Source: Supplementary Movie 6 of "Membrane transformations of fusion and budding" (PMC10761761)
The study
A Perspective that brings together live super-resolution (STED) imaging of how membrane changes shape during exocytosis and endocytosis, mainly in bovine adrenal chromaffin cells in primary culture.

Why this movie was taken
It is an example of membrane behaviour during exocytosis. Green is PH-G, a fluorescent PH domain that binds PtdIns(4,5)P2 and labels the cytosol-facing leaflet of the plasma membrane; it can diffuse into membrane that becomes continuous with it. Red is Atto 532 (A532), a cell-impermeable dye in the bath; it enters cavities open to the outside. Cells in this series are stimulated with a 1-s depolarization. Each frame is a single vertical (XZ) section at the cell bottom: cytoplasm above the membrane, a thin layer of bath and the unseen coverslip below. Panels, top to bottom: green, red, merge. Frame width 1.4 µm; played at 4 times real time. No clock is printed and the frame interval is not given.

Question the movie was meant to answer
How does the shape of the labelled membrane change over time at this spot, and when and where does bath dye appear relative to it?

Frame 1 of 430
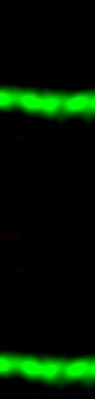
The base of a chromaffin cell faces the bath here, a site where these neuroendocrine cells release catecholamines and peptides from dense-core vesicles. From other work, depolarization opens voltage-gated calcium channels, and calcium entering the cell triggers SNARE proteins to join a docked vesicle to the plasma membrane through a narrow pore. That pore can close again, or widen until the vesicle flattens into the surface, and actin-dependent membrane tension and dynamin influence which happens. The two probes test continuity from opposite sides. PH-G, bound to PtdIns(4,5)P2 on the cytosolic leaflet, can spread onto a vesicle's membrane once it is continuous with the surface, while A532 can enter its lumen only through an opening to the bath.

At this moment the plasma membrane is at rest at this spot: PH-G forms one continuous, nearly flat sheet, with no dome, pit or Ω-shaped profile rising into the cytoplasm. Its brighter patches probably reflect uneven PtdIns(4,5)P2 or slight undulation. No dye-filled cavity is evident, but A532 is almost undetectable even in the bath layer, so its absence is weak evidence. A docked, unfused vesicle could lie above the sheet, since neither probe would reveal it.

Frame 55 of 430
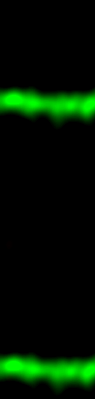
The plasma membrane stays at rest here. PH-G still marks one continuous, gently undulating sheet, and no dome, pit or Ω-profile rises from it and persists. Its brighter patches move or vanish from one sampled moment to the next, as do the small dips toward the bath. That weakens my earlier suggestion of uneven PtdIns(4,5)P2, at least as stable domains. Rapid exchange and diffusion of PH-G, small membrane fluctuations and low photon counts probably explain them better.

A532 gives only a trace at the level of the sheet, on the slightly higher stretch of membrane. The trace flickers, is strongest midway through the interval, and then is gone. With no matching PH-G profile around it, I would not call it a fusion pore or a dye-filled pit; it is close to the detection limit. So neither probe shows that a vesicle has become continuous with the surface here, and the sheet serves as the baseline for any later change.

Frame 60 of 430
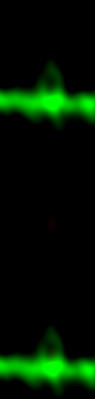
A vesicle has probably just fused here. PH-G, until now confined to the flat sheet, spreads onto a rounded membrane about 0.4 µm across including blur, so its wall-to-wall size is near the roughly 300 nm of chromaffin vesicles (PMC5013665). PH-G first gathers in the sheet at this spot, a faint speck then appears near full height, and an arch follows around a dim lumen. Successive frames blend about eight exposures, so the arch's faintness and slow fade-in are largely averaging: the frame-to-frame gain shows strong labelling arriving within about two frames. A pit that deepened gradually should not do that, so PH-G entering an existing vesicle is favoured, although rapid invagination is not excluded.

PH-G keeps intensifying at the base, perhaps because PtdIns(4,5)P2 is concentrated or membrane is folded around the neck. No gap is resolved there, so any pore is probably narrow.

A532 becomes just detectable in the lower lumen only at the end. This suggests an opening to the bath, but the signal is too weak, and the averaging too long, to establish that dye entry lagged behind PH-G.

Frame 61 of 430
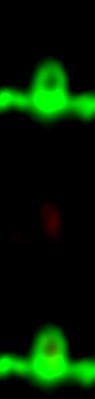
The fused vesicle is now labelled from both sides. PH-G rings its membrane as a closed arch over a dim lumen, with walls about 0.27 µm apart, close to the size of one chromaffin vesicle (PMC5013665). The walls look several times brighter than a frame ago, but this says little about how fast PtdIns(4,5)P2 and PH-G spread: the previous frame blended mostly unlabelled exposures, and the distant sheet also changes abruptly, so some frames are probably missing here. That the arch has kept about the same height still fits a vesicle of set size better than a pit growing inward.

A532 now clearly fills the lumen and reaches down through the base to the level of the sheet, so the weak trace I noted earlier was probably real dye entry. The cavity is therefore open, or was recently open, to the bath. The PH-G-rich base has broadened, but still shows no gap, so the pore is probably too narrow to resolve or hidden by the bright label around it. The vesicle shows no sign of flattening into the surface.

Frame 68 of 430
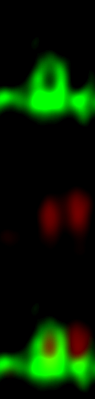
A second vesicle has probably fused beside the first. A532 appears as a barely detectable trace next to the first vesicle's wall, just above the sheet, then brightens until it outshines the first lumen. Its outline is near full size early, which fits dye filling a preformed vesicle better than a pit growing inward. PH-G marks only a faint rise on its far flank, so here dye entry precedes most of the membrane labelling, perhaps because a narrow pore passes dye faster than PtdIns(4,5)P2 and PH-G spread, or because the opening lies outside this section.

Where it opened is unresolved. A very faint dye tail toward the sheet suggests direct fusion, whereas its contact with the first vesicle's brightening wall allows sequential compound fusion, one vesicle fusing onto another already fused.

The first vesicle stays open or at least dye-filled: its A532 rises while its PH-G arch persists with a slightly taller, clearer lumen and no flattening.

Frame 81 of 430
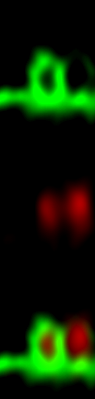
The second vesicle's membrane is now joining the labelled surface, well after dye entered its lumen. A faint PH-G thread first extends from the first vesicle's upper shoulder, then patchy label appears over the top and down the far flank, leaving a thin, incomplete arch around the A532-filled lumen. This supports a preformed, fused vesicle. Its label stays far weaker than the first vesicle's, perhaps because a narrow pore slows PtdIns(4,5)P2 and PH-G spread, or because the vesicle holds little PtdIns(4,5)P2. The thread at the shared shoulder fits compound fusion, but PH-G at the far base and dye tapering toward the sheet fit direct fusion, so the route stays open.

A532 keeps rising in the second lumen, so its opening probably persists. In the first vesicle dye rises briefly, then levels off, probably near equilibrium with the bath, although a plateau alone cannot exclude closure. Its PH-G evens out along the wall and its lumen becomes rounder and wider, while the base stays unresolved. Neither vesicle flattens into the surface.

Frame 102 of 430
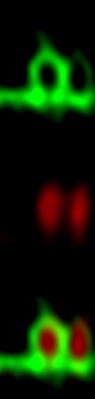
The first vesicle is enlarging after fusion while staying open or dye-filled. It opens from a cramped, thick-walled arch into a rounder Ω-profile: its walls move from about 0.35 to 0.41 µm apart and its top rises from about 0.68 to 0.79 µm above the sheet, so thinner label on the walls cannot explain all the change. In other work, such growth through a narrow pore is called enlarge fusion and slows release of contents (PMC9444071). A532 becomes broader as the lumen widens, as expected if dye keeps following from the bath; more of the lumen moving into the section could add to both.

Its base resolves gradually into two PH-G foci with a dimmer stretch between them, into which the dye tapers. These are probably the two flanks of a neck, but PH-G still bridges them, so no pore is visible.

A thin PH-G spike also grows from the apex into the cytoplasm and persists. It may be membrane pulled by actin or a motor, or the edge of another membrane.

The second vesicle's arch fades, then returns more complete, while its dye profile narrows with little loss of peak brightness. That suggests it is starting to shrink or be compressed, though movement out of plane could contribute. The fusion route remains unresolved.

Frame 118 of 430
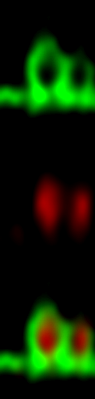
The first vesicle keeps enlarging, now more in width than in height, while staying open or dye-filled. Its walls move from about 0.41 to 0.47 µm apart, and its crown rises only slightly as the PH-G spike shortens and a rounded dome replaces it. A532 extends upward beneath that dome. The spike was therefore probably part of this vesicle's own membrane, making my alternative of a separate membrane less likely. Widening is not what a simple upward pull predicts, so water or membrane entering the vesicle probably contributes alongside any pull by actin; neither is measured here, and a shift relative to the section could add to it. By the end the crown is diffuse, as if the membrane there curves obliquely through the section.

At its base, the two PH-G foci blur together and then separate again around a tapering dye tail. This fits a persistent narrow neck, although PH-G still bridges it.

The second vesicle shrinks: its A532 profile becomes shorter and slightly narrower, its total dye falls by about 15%, yet the dye stays almost as bright at its centre, while PH-G thickens around its base. A smaller lumen still filled with bath dye explains this better than closure and bleaching. It may also be leaving the section.

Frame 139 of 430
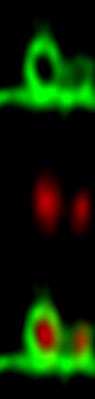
The first vesicle grows taller while its neck probably narrows or tilts out of the section. Its top rises from about 0.83 to 0.94 µm above the sheet without further widening, and the diffuse crown sharpens into a wall. The two PH-G foci at its base draw together and then merge into one bright bar that lasts, so PH-G now rings an oval lumen completely. Closure by fission is possible, but an open pore too narrow to resolve would look the same. A532 stays bright inside, which does not settle it, because a sealed vesicle could keep its dye. In another movie of this series, of pore closure, the trapped dye fades while the PH-G ring stays; the lack of fading here leans toward an open pore, if excitation is similar.

A thin PH-G spike returns intermittently at the apex and ends broader and fainter, fitting a pull on this membrane, probably by actin, as the vesicle elongates.

The second vesicle goes on shrinking. Its A532 profile becomes narrower and shorter, losing about a fifth of its total dye while its centre stays as bright, and its PH-G arch blurs. The bright wall shared with the first dissolves into haze, so the vesicles may be separating, or their contact may be turning oblique to the section. Neither flattens.

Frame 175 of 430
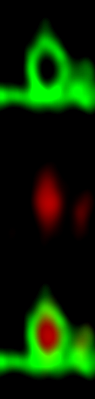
The two vesicles now diverge. The second loses A532 steadily, to about half its starting brightness, although the dye profile keeps most of its height. Its PH-G arch loses a clear lumen and becomes a faint mound over a thickening base. Pore closure followed by bleaching of the trapped dye could explain the fading, but a closed vesicle should keep its outline, as it does in this series' movie of pore closure. Its width had been falling before its dye dimmed, the same order as in the series' movie of a vesicle shrinking away after fusion, so shrinkage explains it better; movement out of the section would also weaken both signals. Some dye remains, so full collapse has not been shown.

The first vesicle keeps its oval PH-G ring and bright A532 under presumably similar excitation, and its lumen widens a little. This strengthens the case that its lumen still exchanges dye with the bath, through a pore hidden in the single PH-G-rich base. Dye briefly reaches down into that base before retracting, which fits a narrow neck without proving one. Its apex stays drawn to a fluctuating point, probably under continued pulling by actin, yet the vesicle gains no lasting height.

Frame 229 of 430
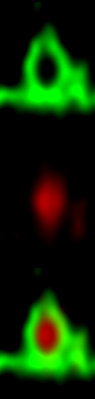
The second vesicle is probably losing its lumen while its membrane stays. Its A532 holds fairly steady at first, then drops late to a thin, faint streak. Over the same period PH-G strengthens on its far flank, and the profile narrows toward the first vesicle into a compact column with no clear lumen, briefly very bright before dimming. My previous note treated loss of both signals as possible movement out of the section; stronger PH-G now makes simple departure less likely. Compression, shrinkage or a tilted edge-on wall would fit better. The column keeps most of its height, so it has not flattened into the surface. Pore closure with bleaching could also explain the dye loss.

The first vesicle remains stable: PH-G rings its lumen and A532 stays bright and slightly broader, still favouring a narrow, unresolved pore. Its apical spike comes and goes and its lumen briefly skews, then recovers, so any pulling, probably by actin, produces no net growth.

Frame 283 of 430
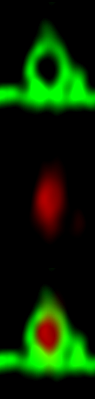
The second vesicle is probably shrinking towards the plasma membrane. Its column becomes a lower, solid PH-G peak with a broad foot on the sheet and no resolved lumen, while A532 fades further to a barely detectable trace. Strong PH-G persists throughout, flaring briefly beside the first vesicle midway, so the membrane remains in the section and simple departure stays unlikely. Compression by its neighbour or an obliquely cut wall could also produce a solid profile. The residual peak and dye mean full flattening is not shown. A dim cleft now parts the lower peak from the first vesicle, so its clearest continuity is with the sheet; this leans toward direct fusion but cannot reveal the original route.

The first vesicle holds its size, PH-G ring and bright A532, continuing to favour an open, narrow pore. At the end its lumen dips between two PH-G-rich flanks, perhaps the neck coming back into view, though PH-G still bridges it. Its apex stays pointed, consistent with sustained pulling, probably by actin, without net growth.

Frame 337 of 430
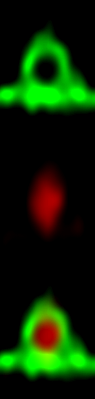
The second vesicle has probably almost merged with, or shrunk down to, the plasma membrane. Its solid PH-G peak wavers but drops overall, ending as a bright spot within the sheet below a faint slope against the first vesicle. This membrane could be flattening into the surface, although shrinkage or partial movement out of the section would look similar. Only a trace of A532 remains there, and comparable traces flicker on the first vesicle's other side, so I no longer count it as good evidence of a surviving lumen. The cleft between the vesicles also comes and goes, which weakens my lean toward direct fusion.

The first vesicle persists, with A532 still bright, continuing to favour a narrow open pore. Late on, its oval lumen becomes rounder and wider under a blunter crown, perhaps as apical pulling eases, though a thin PH-G spike still reappears briefly. The dip at its base recurs only intermittently within the PH-G-rich bar, so the neck has not stably reopened to view.

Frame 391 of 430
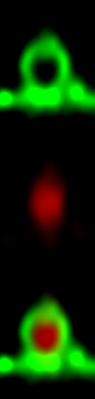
The first vesicle holds a stable Ω-like state rather than flattening. PH-G still rings a round lumen of little-changed size, and A532 stays bright with a faint tail into the PH-G-rich base, continuing to favour a narrow pore too small to resolve. Late on, its far flank curves inward above the sheet instead of sloping straight into it, so the body stands out more clearly from its base. The neck region may be tightening, but a small tilt would look similar and fission is not shown. The apical PH-G spike lengthens, then shortens to a blunt crown, and faint dye briefly extends beside it; any pulling, probably by actin, is therefore transient.

The second vesicle's remnant rises again as a small PH-G peak, then settles back as a bright spot on the sheet. A faint A532 trace recurs with it and is usually stronger than on the other side, so I dismissed that trace too readily: a small dye-containing remnant may survive, and its merger with the surface is unproven.

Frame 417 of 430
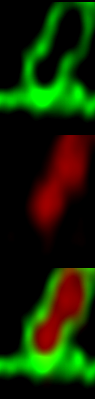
A third vesicle has probably fused onto the first, making this sequential compound exocytosis. The first vesicle stays rounded at first; then its PH-G wall weakens at the upper shoulder, and in the same frame A532 enters a compartment beyond it. The dye seems to brighten over about eight frames, but that is the running average: the frame-to-frame gain shows near-full filling within two or three frames, at full extent. PH-G follows over about five, patchy at first and then lining both sides. By the end one labelled outline encloses two dye-filled lumens joined by a wide waist, with the upper one extending past the field. Rapid filling at full extent favours a preformed vesicle over stretching of the first, although a compartment moving into the section is possible.

Total A532 in the section nearly doubles while the first lumen dims by only about a fifth. Sharing the first lumen's dye alone would dim it much more, so most of the new dye probably came from the bath. That is the best evidence yet that the first vesicle's hidden pore was open, unless the third vesicle has its own opening outside the section. The apical PH-G spike runs into the new compartment's near wall, so it may have been a contact with that membrane, making my attribution to actin pulling less secure. The second vesicle's remnant persists as a low PH-G peak.

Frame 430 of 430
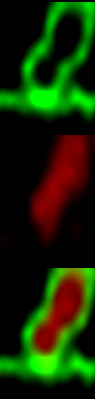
The first and third vesicles now behave as one compound cavity. PH-G strengthens along the third vesicle's walls, most in its upper part, then evens out as a labelled crown begins to close over the lumen. Together these fit PtdIns(4,5)P2 and PH-G spreading from the first vesicle onto a fused membrane, although movement into the section could also reveal the crown. Total A532 stays steady, while the first lumen dims slightly further and the waist brightens slightly, until the two lumens form one nearly even dye column. This supports exchange through a wide connection. The top of the new vesicle lies near the field edge, so its full size remains uncertain.

The first vesicle still does not flatten. Its base becomes a compact PH-G-rich plug into which A532 tapers, as expected of a narrow pore, but no opening is resolved and late closure cannot be excluded.

The second vesicle's remnant sinks to a low PH-G ridge on the sheet. A very faint A532 trace persists there, so complete merger remains unproven.

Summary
In chromaffin cells, depolarization admits calcium, and SNAREs then fuse dense-core vesicles with the plasma membrane through narrow pores. With no printed clock or frame interval, I can time events only by frame number; each frame also blends about eight exposures, and frames are probably missing between 60 and 61. The sheet was flat and essentially dye-free until about frame 55. By frames 60–61, PH-G had spread around a vesicle-sized arch and A532 had entered it, so a vesicle had probably fused. A second dye-filled compartment appeared beside it at frames 63–68, and its PH-G outline followed from about frame 70. The first vesicle then enlarged, its walls moving from about 0.3 to 0.55 µm apart, and kept its dye without flattening. The second did the opposite: its total dye fell from about frame 85, it had no clear lumen by about 175, and by frame 337 it was a low, fluctuating PH-G remnant. At frames 411–417 a third vesicle probably fused onto the first. At frame 430 one PH-G outline enclosed both lumens, joined by a wide waist above a PH-G-rich base.

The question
The movie answers this partly. Shape is clear: a flat sheet (frame 1) becomes an arch (60–61), gains a neighbour (63–81), grows into a larger rounded or pointed Ω-like profile (81–405) while that neighbour shrinks, and ends as a two-lobed cavity (417–430). Dye order differs by vesicle. A532 became detectable in the first lumen as its PH-G arch was completed, too close together to order. In the second it preceded most of the PH-G. In the third it filled within two or three frames while PH-G took about five. Fast filling at full extent favours fusion of preformed vesicles over invagination. Sequential compound fusion is best supported for the third vesicle. Pore opening, the second vesicle's route and final closure remain unresolved in one section.

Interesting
First, neighbours met opposite fates: one grew while the other shrank. Both resemble outcomes described elsewhere as enlarge and shrink fusion, where osmotic pressure squeezes the vesicle and actin provides membrane tension (PMC9444071). The second vesicle narrowed before its dye dimmed, which argues against pore closure and bleaching. The difference is clear, but the cause is a guess. Actin inhibition or altered osmolarity, with volumetric imaging to exclude movement out of the section, would test it.

Second, A532 filled the second vesicle before PH-G marked most of its membrane. A narrow pore might pass dye faster than lipid, or the vesicle might deplete PtdIns(4,5)P2. My confidence is moderate, given PH-G's weak signal. A second membrane probe that does not bind PtdIns(4,5)P2 would separate these.

Third, total A532 in the section about doubled when the third vesicle filled, while the first lumen's dye brightness fell by only about a fifth to a third. The extra dye probably came from the bath through the first vesicle's unresolved pore, so that pore was probably still open after its long Ω-like phase. The first vesicle's apical spike met the third vesicle's wall and might be a contact preceding fusion. Confidence is moderate for the open pore, low for the contact. Bleaching dye in the first lumen would test the pore; labelling vesicle membranes beforehand would test the contact.

